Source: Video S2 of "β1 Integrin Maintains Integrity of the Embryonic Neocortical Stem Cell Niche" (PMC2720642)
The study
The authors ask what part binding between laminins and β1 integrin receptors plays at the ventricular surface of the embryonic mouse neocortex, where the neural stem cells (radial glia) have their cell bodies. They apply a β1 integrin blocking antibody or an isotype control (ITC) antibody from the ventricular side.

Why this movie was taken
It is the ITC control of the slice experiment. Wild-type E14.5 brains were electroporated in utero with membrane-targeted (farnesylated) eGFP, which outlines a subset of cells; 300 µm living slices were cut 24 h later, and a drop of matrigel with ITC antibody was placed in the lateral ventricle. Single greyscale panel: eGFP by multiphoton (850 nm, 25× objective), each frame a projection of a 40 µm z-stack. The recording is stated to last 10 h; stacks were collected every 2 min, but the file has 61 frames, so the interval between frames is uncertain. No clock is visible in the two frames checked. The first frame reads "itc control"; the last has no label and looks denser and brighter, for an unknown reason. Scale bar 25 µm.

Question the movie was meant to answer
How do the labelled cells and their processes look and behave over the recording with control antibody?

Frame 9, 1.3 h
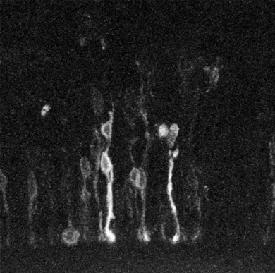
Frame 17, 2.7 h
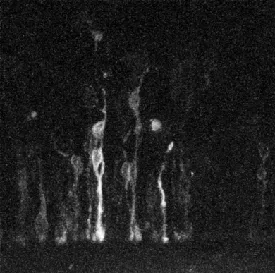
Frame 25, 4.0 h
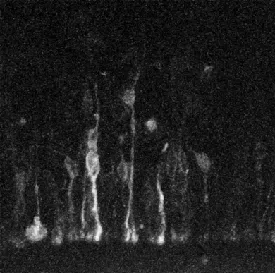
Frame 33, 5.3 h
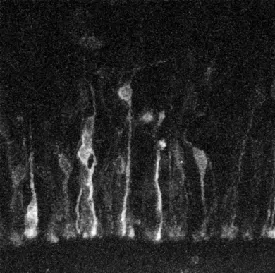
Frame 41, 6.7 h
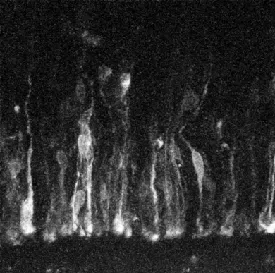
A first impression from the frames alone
An apically anchored cell keeps redirecting a tangential basal branch. The cell keeps a straight apical process down to the endfoot row. Its basal end turns one way at 3.3 h, forms a T with arms on both sides at 4.2 h, sends a bright-tipped arm roughly 25-30 µm along the tangential axis at 4.5 h, and points to the opposite side at 6.0 h. A mature radial glial fibre should run steadily toward the pia. The cell may be a progenitor with a short or lost basal process, or a cell starting multipolar remodelling before releasing its apical endfoot. The notes mention only one basal branch at 6.0 h. Branches of other cells passing in and out of depth could mimic the turning.

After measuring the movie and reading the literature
Apparent branch turning is mostly depth jitter
In one living slice of embryonic mouse cortex, one cell seems to keep switching a sideways branch from side to side, but its left arm blinks in step with small jumps of the image, as do unrelated objects elsewhere, while its right arm probably grows about 20 µm and then disappears for a reason the movie cannot settle.

What cannot be tested comes first: the file holds only projections, so depth is never seen, and nothing marks the cell's fate. All of this concerns one cell in one movie.

The first reader saw a cell attached to the ventricle that keeps redirecting a sideways basal branch. The arms are real features of the movie. The repeated redirection is not supported.

The clue is how the picture moves. Frames hop by several pixels on top of a slow drift, as expected when a stage returns to several positions, which is how the authors recorded. After registration, the left arm is brighter in all seven frames on the high side of the hop than in any of the seven on the low side; five middle frames are mixed. In the kymograph the arm switches on and off along its length. A wider check supports an imaging cause: 10 of 102 tiles of labelled tissue blink with the same hop, five of them in unrelated places, while the typical tile shows none. Both arms are already visible at 3.0 h, and pooled frames show both sides up to frame 35. I infer that the left arm lies at a face of the imaged slab. It may not even belong to this cell, since its far end later becomes a soma-like body.

The right arm is more interesting but weaker than I first judged. Its tip advances 20 µm in 100 minutes, with a club-like end, yet it was measurable in only 7 of 11 frames, and one of the tests shows a weak dependence on the hop (p=0.048). It is gone by frame 36. A bright blob nearby fades over the same frames, while a rod does not, so focal drift explains the loss at least as well as retraction.

The apical process can be followed in projection, but another soma and several endfeet share the column, so attachment is likely rather than shown.

The paper appears to mark this cell's column in Fig 5B as a straight, attached control; the 3 h 20 min panel shows the right arm, which the text passages I read do not mention. Figs 4, S5 and S6 do not show the event. The nearest paper opened filmed a ventricular-zone neuron whose basal process branches transiently; extension and retraction by multipolar neurons is well known. The one other time lapse gave no match by eye.

Verdict: the headline behaviour is a sampling artefact. What remains is one plausible growing arm of a known kind.

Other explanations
(a) Left arm belongs to a second cell, about 50%, compatible with depth jitter. FOR: its far end later becomes a soma-like body with its own curved process. AGAINST: in single high frames it meets the neck of the central cell.
(b) True repeated redirection, about 4%. FOR: nothing beyond the raw sequence. AGAINST: both arms coexist from 3.0 h; visibility follows jitter.
(c) Fixed T- or Y-shaped process revealed by slow drift, no growth at all, about 35%. FOR: drift of about 28 px and 40 px, changing content, blob fading with the right arm. AGAINST: ordered tip advance; the tip club at frames 26-35 does not follow jitter.
(d) Radial glia whose pial fibre lies out of depth, with side extensions, about 25%. FOR: faint basal extension in some frames. AGAINST: it is too faint to trace.
(e) The apical process belongs partly to a lower soma in the same column, about 20%. FOR: overlapping processes and endfeet. AGAINST: in frames 26-37 the process looks continuous.
(f) Failing cell health, about 20% as a contributor. FOR: the soma brightens and deforms after about 6.2 h. AGAINST: new cells continue to appear and stay attached.

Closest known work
Nearest: PMC2398773 (opened). Two-photon slices of mouse telencephalon at 10 min intervals; one example neuron in the ventricular zone grows a basal process that branches transiently, and neurites grow and retract. Same: transient basal branching on this time scale. Differs: E10.5 and an identified neuron; apical attachment is not claimed in the passages read. Left as new: only a possible apical attachment during the branching, unproven here.
PMC5472699 (opened): review; neurites of multipolar neurons extend and retract frequently; daughters keep an apical domain and withdraw it later. PMC4231986 (opened): review; multipolar processes in different directions, axons begun in that phase. PMC7822038 (opened): review; dynamic extensions along radial glial basal processes; differs in having a continuing pial fibre. PMC5945229 (not opened; abstract): prospective neurons keep an apical endfoot for a transition period.

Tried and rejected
Contiguous reach along a drawn path: unstable because the noise bands caught neighbouring cells. Shared jitter between S2 and S3: none, |r| at most 0.21. A first version of the tile and neighbour test returned no output; a lighter version ran. Repeated or spliced frames: no exact duplicates (mean frame differences 7-23); saturation at most 0.3%. I dropped my earlier statements that the right arm is independent of jitter and that loss by retraction is as likely as not: checks speak against both.

